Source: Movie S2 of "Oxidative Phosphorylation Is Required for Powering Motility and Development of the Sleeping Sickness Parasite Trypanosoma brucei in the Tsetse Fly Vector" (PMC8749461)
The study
The authors make bloodstream-form T. brucei (strain EATRO 1125 AnTat1.1 90:13) with changes in the mitochondrial F1Fo-ATP synthase or without mitochondrial DNA, induce them to become the insect (procyclic) form in culture, and test growth, ATP production, movement and infection of tsetse flies.

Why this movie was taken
It is one of four recordings, each of a different cell line, for comparing live cells by eye. This one is WT/L262Pγ clone 1: one allele of ATP synthase subunit γ is wild type and the other carries the L262P mutation. Differentiation was induced with cis-aconitate at 27°C, then cells were kept in low-glucose SDM80 medium; filmed at day 6 after differentiation. Single panel, greyscale light microscopy, no fluorescent marker described. Frame interval and scale are not given for this file; the tracking movies in the methods used a 10× objective and lasted 20 s, but it is unsure whether this is one of them.

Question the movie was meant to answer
Do the parasites of this cell line move, and if so, how (travelling through the field or moving on the spot)?

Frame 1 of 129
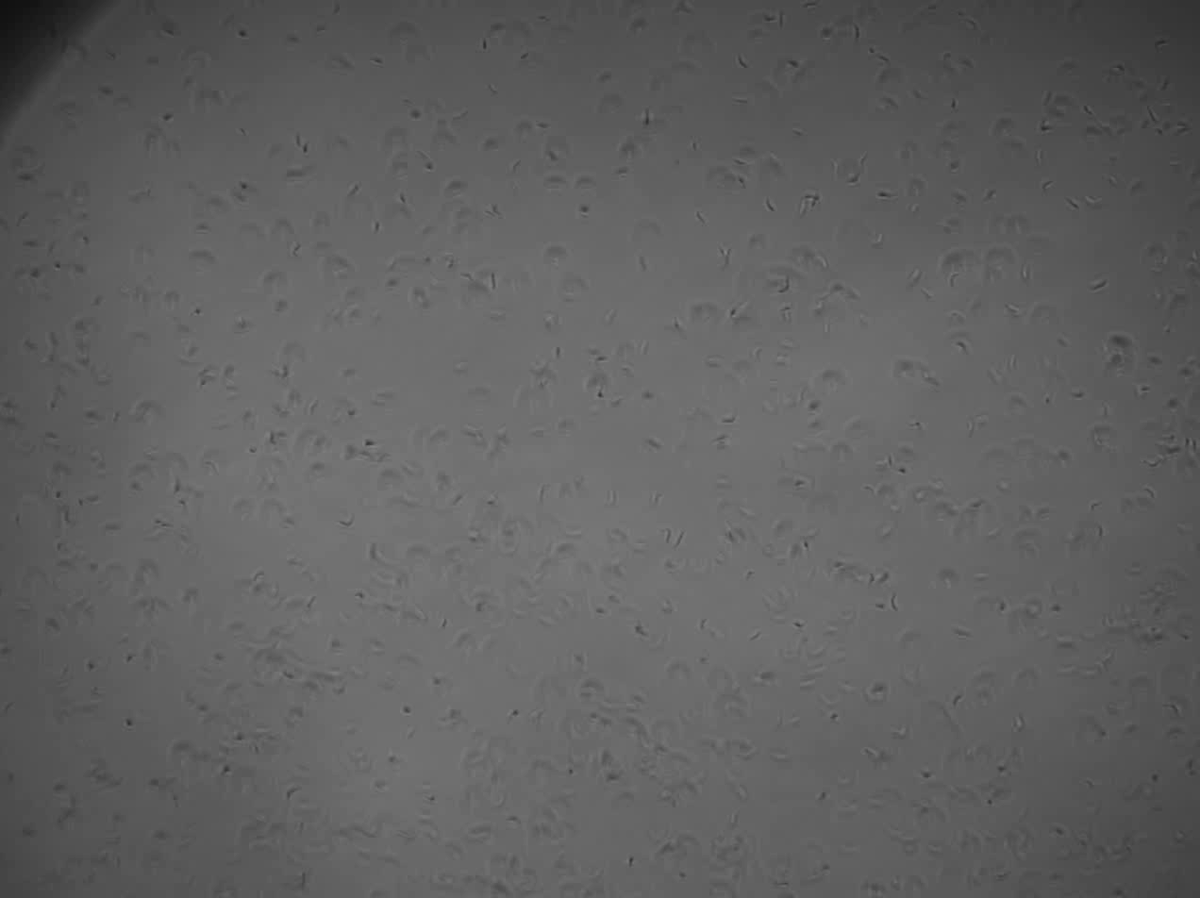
These are *T. brucei* cells six days after they were triggered to leave the bloodstream form for the insect, procyclic form. Each trypanosome normally swims with a single flagellum attached along its body: ATP-driven dynein motors bend it, usually in waves from tip to base, pulling the cell flagellum-first, while reversed or irregular beating makes it tumble in place. Bloodstream forms get their ATP from glycolysis and run ATP synthase backwards to keep the mitochondrion energised. Procyclic cells short of glucose rely more on proline oxidation, with the enzyme making ATP. In other work, L262P in subunit γ allowed survival without mitochondrial DNA, probably by weakening the coupling between F1 and the proton-conducting Fo. This line keeps one wild-type allele, so the movie asks whether its mixed enzyme pool still goes with active swimming.

At the start the population is abundant and dispersed, with many cells still slender or gently curved and only loose local crowding. The cells lie at several depths, so the broad, faint crescents are probably defocused cells, and the compact dark ones could be end-on or rounded. Shape suggests many cells are intact, but a single frame cannot show whether their flagella are beating or whether they travel.

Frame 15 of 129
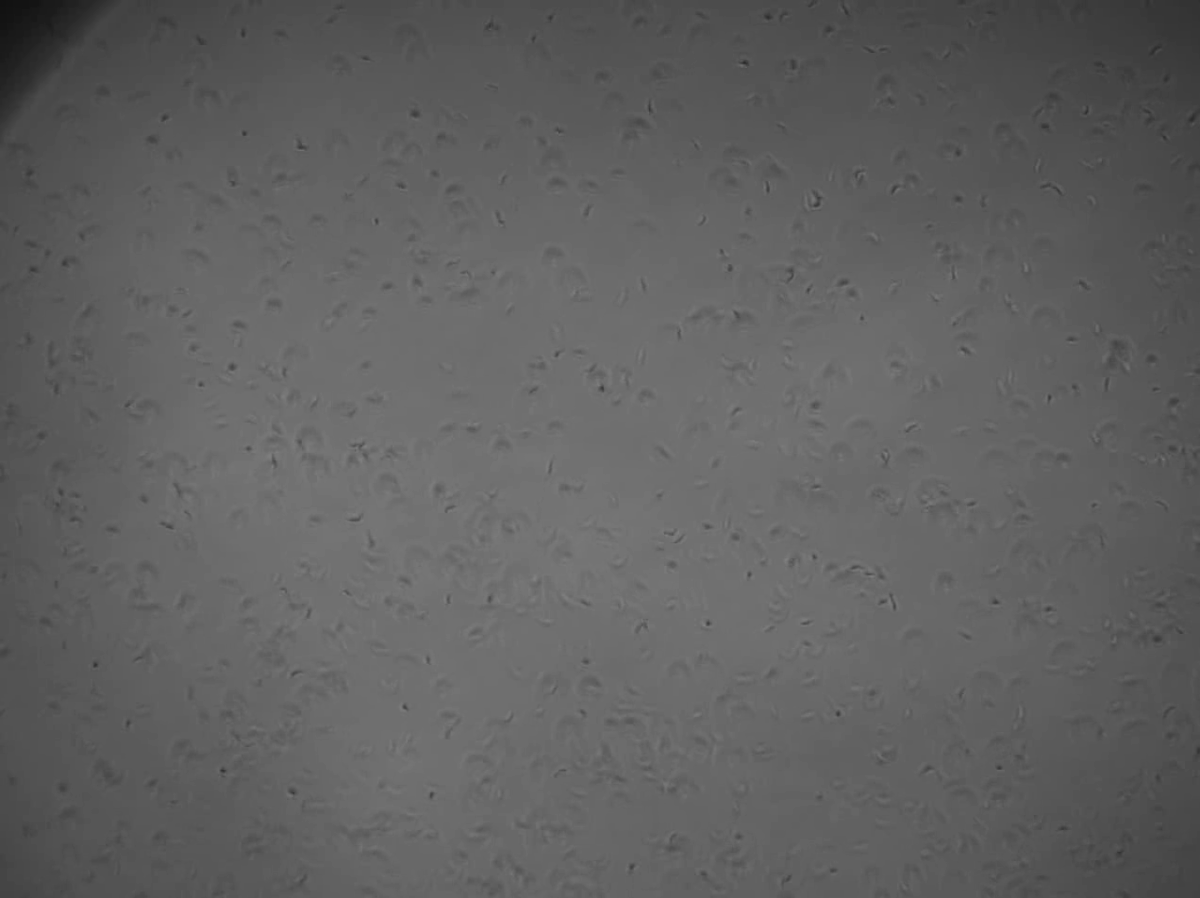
Many of these trypanosomes are actively moving, and they do so in two ways: some bend and turn where they are, while others swim through the medium. Near the centre of the close-up region, one curved cell keeps almost the same place while its body tilts steeply and then swings nearly horizontal. A blurred cell just beside it glides toward it in a straight line, covering well over a body length. At the right edge of the region, two slender cells advance about one and a half body lengths each, on headings quite different from the glider's. Of the cells that can be followed, about a quarter shift by two-thirds of a body length or more.

The headings have no common direction and loose clusters stay put, so flow or stage drift cannot explain the travel; each cell is propelling itself. Flagellar dyneins are therefore working, which means these cells have enough ATP for beating and for thrust. Straight advance fits waves that keep one direction, probably the usual tip-to-base beat, although single waves are too small to see here. Turning without progress would fit irregular beating or wave reversals, or cells held at the glass or by neighbours. Movement does not reveal whether the ATP comes from ATP synthase or from substrate-level phosphorylation.

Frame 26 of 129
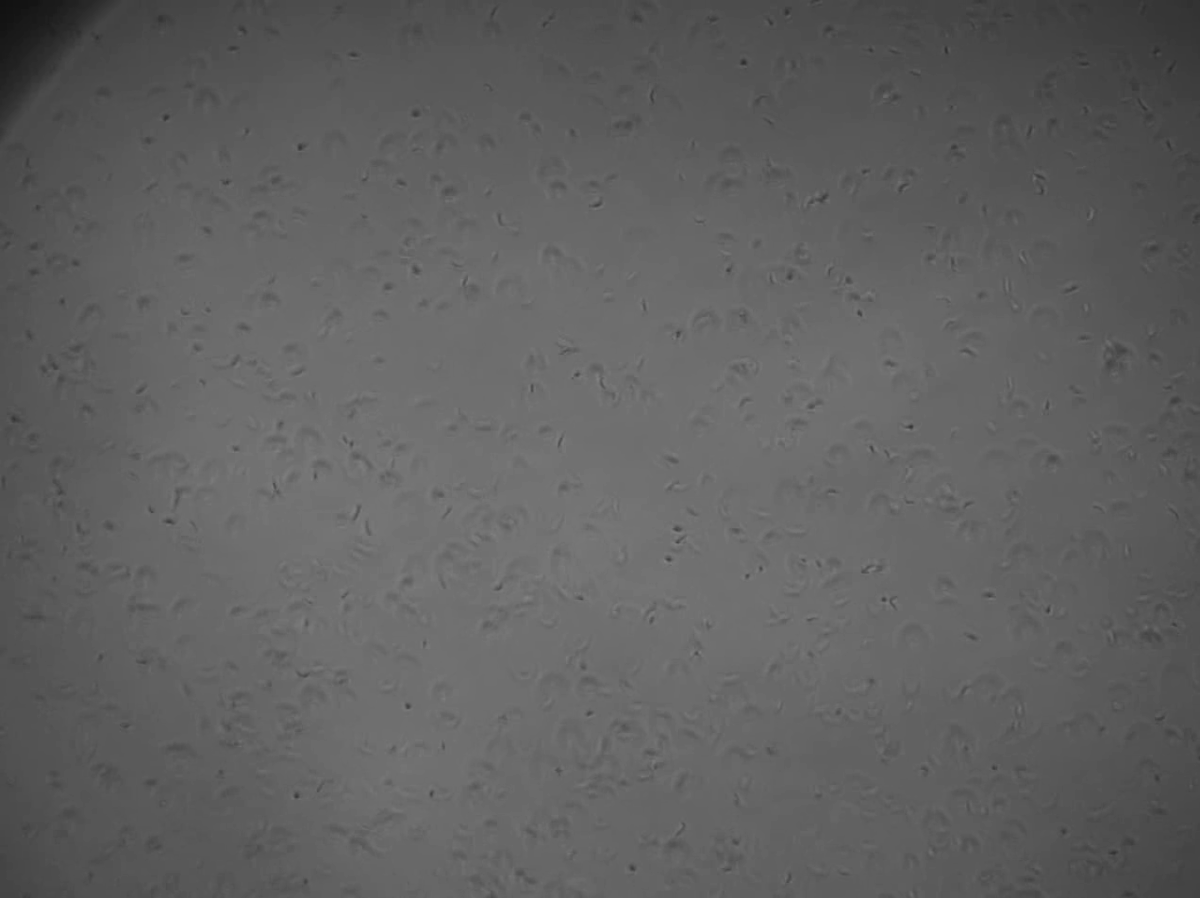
The trypanosomes keep propelling themselves, and several cells now hold the headings they had before. In the close-up region, the blurred glider carries on along the same straight line for another body length. A slender cell just above the region's centre runs about one and a half body lengths straight ahead, in a different direction. Keeping one heading over successive intervals is what a sustained wave direction would give, and tumbling alone would not.

Other cells still turn without leaving: the curved cell beside the glider lies nearly horizontal for most of the interval and ends steeply tilted at almost the same place. Lower in the region, one compact dark body changes from a dot to a short streak on the spot, so it is probably a live cell tipping in and out of an end-on view.

Unrelated cells all change together at the end of the interval. The swimmers jump ahead there along their own paths by about five ordinary steps, so frames have probably been lost and this is not a synchronised burst. Beat rate and true speed therefore cannot be judged.

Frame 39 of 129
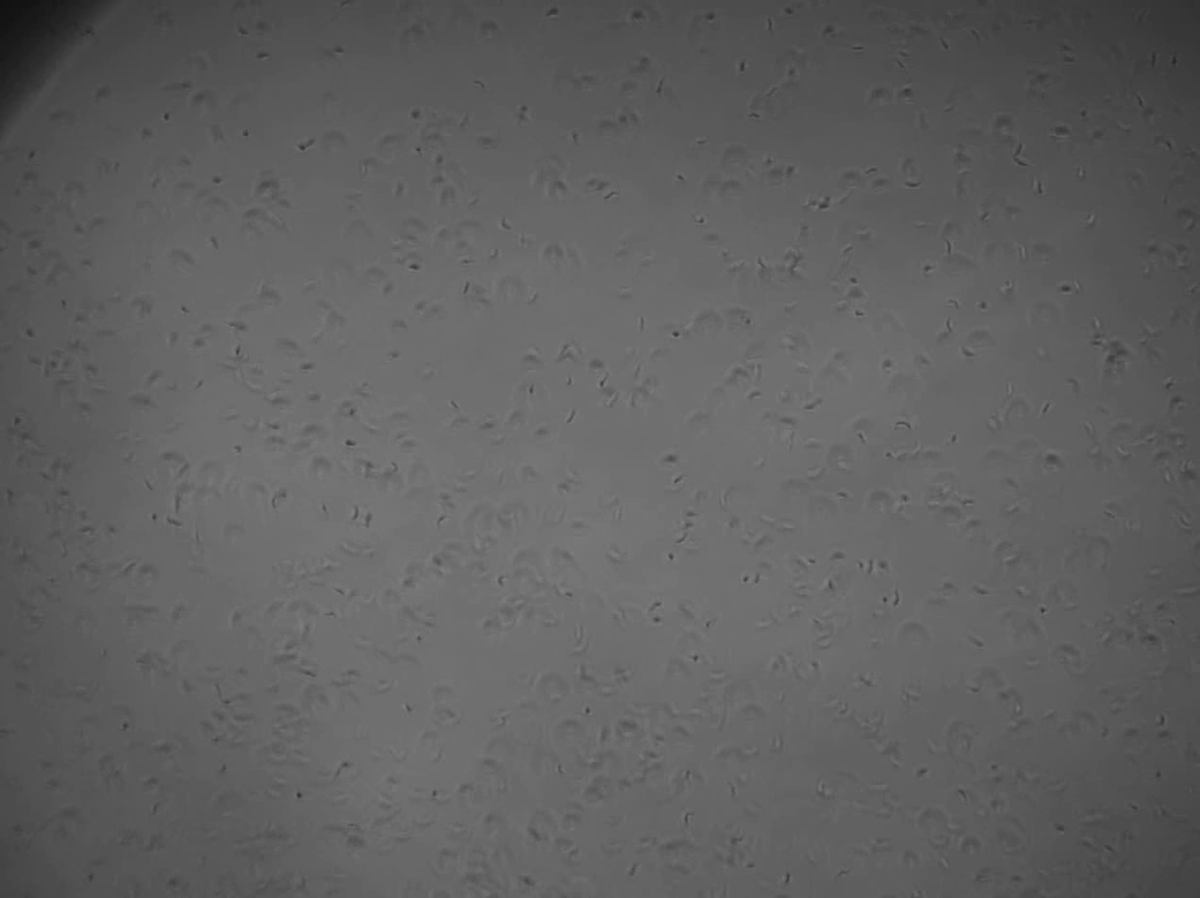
The trypanosomes include clear swimmers, some of them fast. In the close-up region, one thin cell runs straight ahead for about two body lengths, passing to one side of the curved cell that has been pivoting in place. From the opposite direction, another slender cell advances by about a body length until it lies next to that curved cell, so the two now form a close pair. Their partnership comes from one cell swimming up to the other, which suggests a chance contact and not two daughters still joined after division.

The slender cell that was running above the region's centre keeps its heading for about another body length. Farther right in the field, a small dark cell continues along the straight path it has followed since the start, turning its body a little as it goes.

Headings differ from cell to cell and opposing swimmers pass within a few body lengths of each other, so flow cannot be carrying them. Turning on the spot continues in other cells, as irregular beating or attachment to the glass would produce. The population therefore mixes travelling and pivoting cells under the same conditions.

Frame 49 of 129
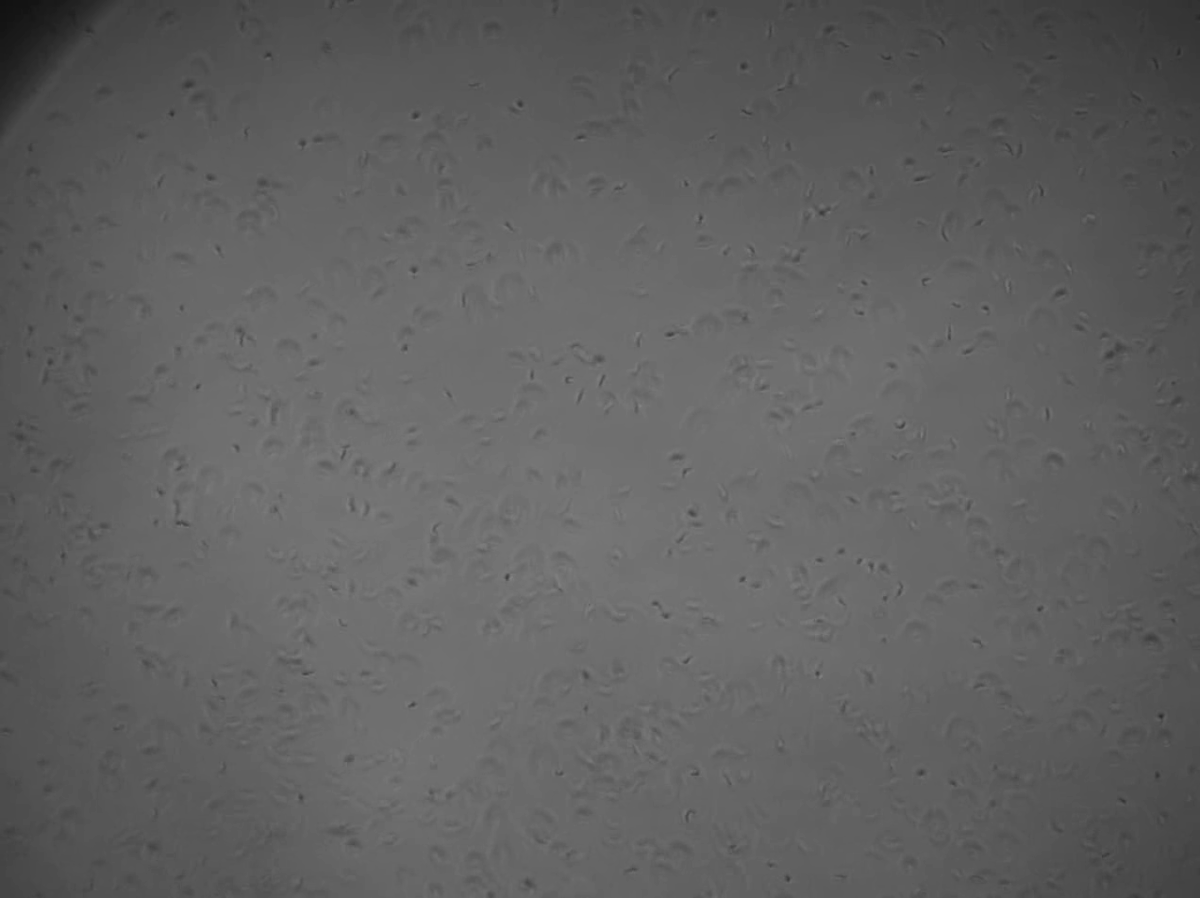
The trypanosomes keep swimming and turning side by side. In the close-up region, the thin fast cell runs on for about another body length before it reaches blurred neighbours and is lost. Near it, the slender cell that had been travelling straight slows to about half a body length, probably the same cell throughout, and goes from a compact comma to a steep streak and then bends again. A run that gives way to curling fits a flagellum whose waves have become irregular or reversed, the usual way a trypanosome stops and reorients.

The close pair beside it stays together while the tilts of its two members change separately, and both edge forward by half to two-thirds of a body length in the same direction. To the right of the field's centre, the small dark cell covers nearly another body length on its old heading.

One dark body in the lower part of the close-up keeps its place but turns from a dot into a short, tilted streak. It is therefore probably a live cell pivoting about a fixed point, perhaps held at the glass, and less likely debris.

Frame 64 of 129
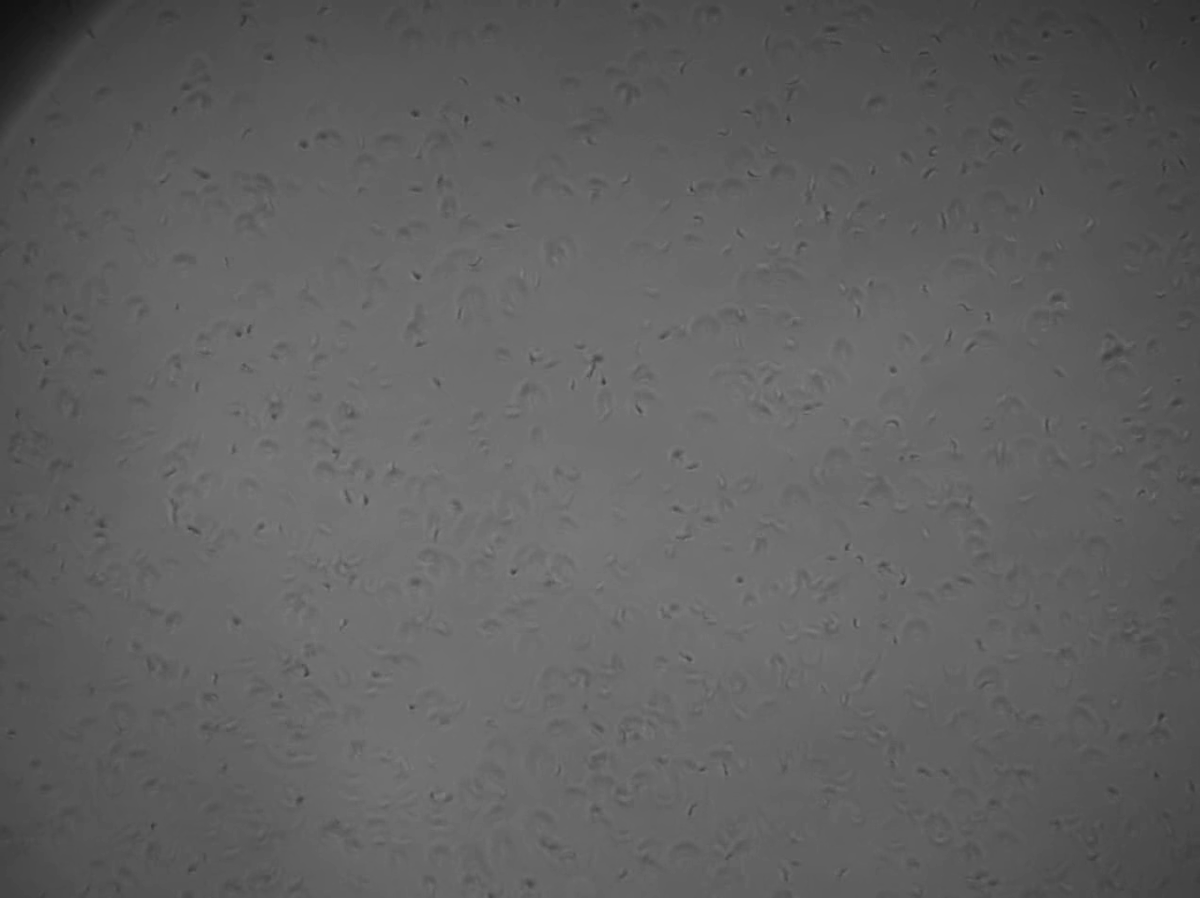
The trypanosomes go on swimming and turning, so activity is sustained and not a brief burst. In the close-up region, the cell that had slowed and curled now runs again, for about one and a half body lengths, on a heading turned away from its earlier one. Run, curl and run in a new direction is what swimming interrupted by tumbling would look like; in other work irregular or reversed flagellar waves cause such turns.

One isolated cell in the same region goes from a slim streak to a compact dot, then lengthens again at the same spot. It probably tips or rotates until seen nearly end-on and swings back, as pivoting from an attachment would do; a compact outline need not mean a rounded, inactive cell. The close pair stays side by side with small changes of tilt and edges forward together by about half a body length.

Across the field, about a quarter of the cells that can be followed shift by two-thirds of a body length or more, on mixed headings. Continued beating and thrust imply a maintained ATP supply, but not whether the wild-type or mutant γ-containing enzyme contributes.

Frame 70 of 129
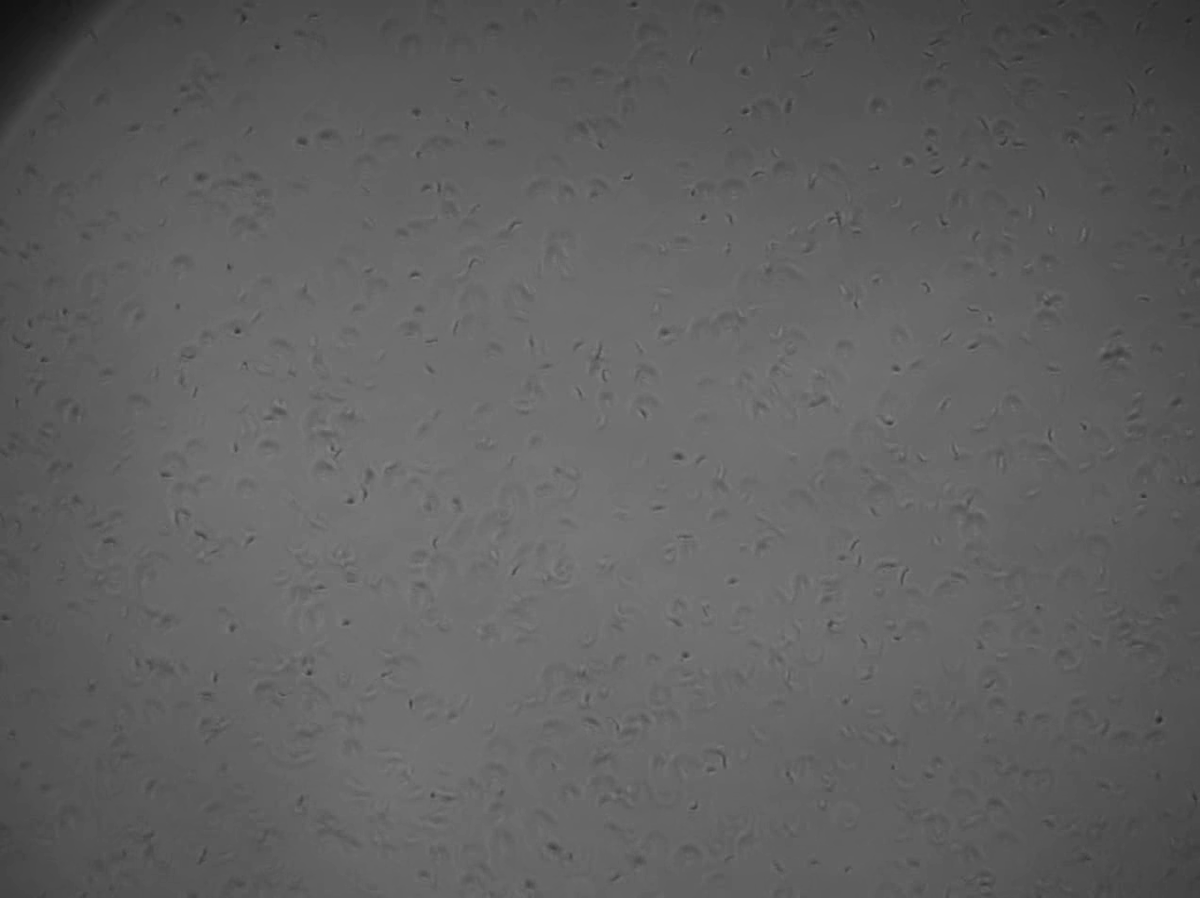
The trypanosomes keep covering ground in this short interval. Near the centre of the field, one slender cell moves more than a body length in one direction, and to the right of it the small dark cell goes on along its straight path. In the close-up region, the two side-by-side cells change arrangement: one lengthens and stands upright in a staggered position, while its partner shortens to a compact body close to its earlier site. Such unequal changes between neighbours fit independent dynein-driven beating.

Most of this happens in one step partway through, in unrelated cells across the field. At that step swimmers advance along their own headings by four to five times their usual amount, as they would if frames were missing. A synchronised burst is not needed to explain it, and the rearrangement of the pair probably took longer than the single step suggests.

Travelling and turning therefore continue together. Cells that shift do so on many headings, so the movement comes from the cells and not from the medium.

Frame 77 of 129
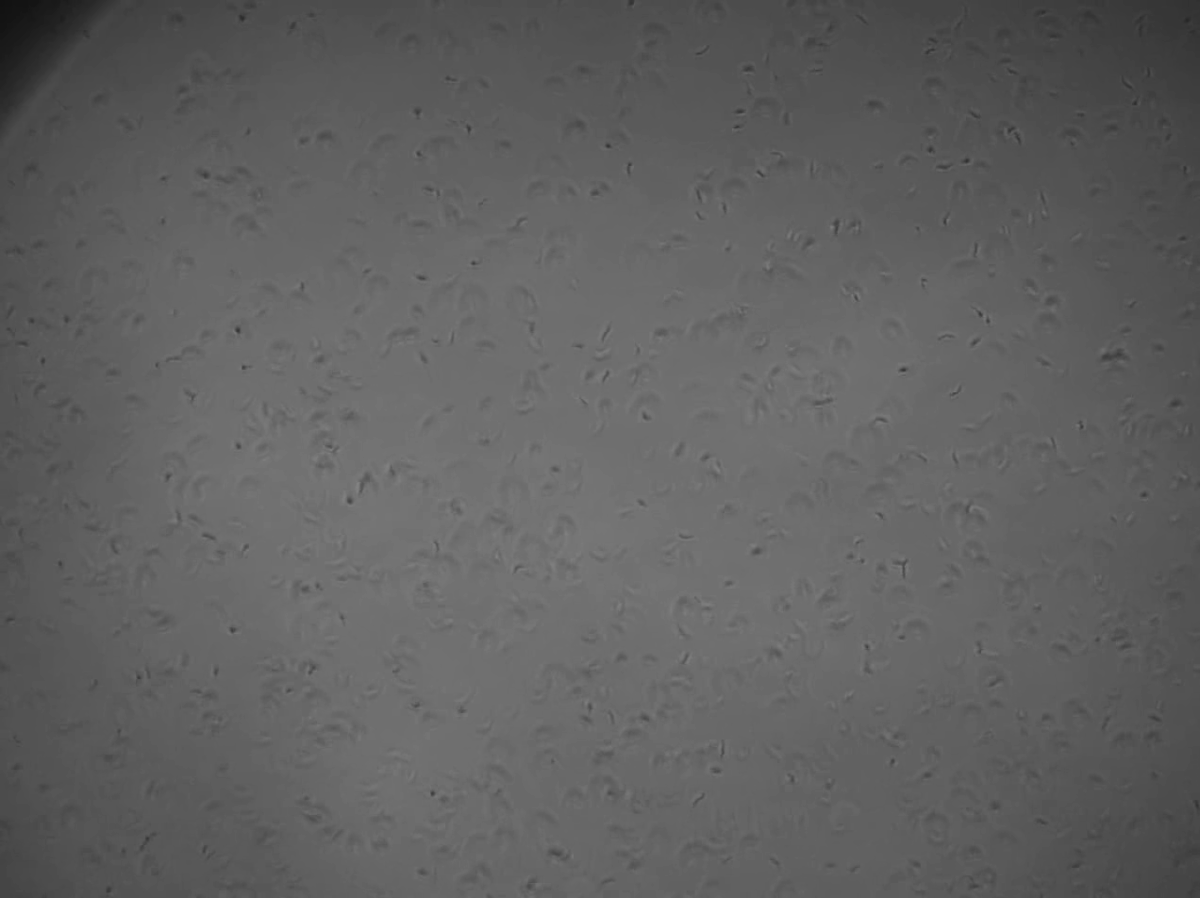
The trypanosomes keep swimming, with turning on the spot in other cells. Near the centre of the field, the slender cell travels on by about another body length in the same direction while its outline shortens and lengthens. That combination fits a cell rolling and bending as it is driven forward, with no loss of heading. The small dark cell to its right also holds its course for about another half body length.

In the close-up region, one compact body opens into a slim streak where it lay, which again fits a cell tipping out of an end-on view. Nearby, one member of the close pair changes its bend and tilt and moves forward by about two-thirds of a body length, while its compact partner barely moves. Dynein-driven beating in the first cell explains this better than flow, which should carry both.

The pair is thus loosening through the movement of one member. Contact with a neighbour may slow a cell for a while without holding it for good.

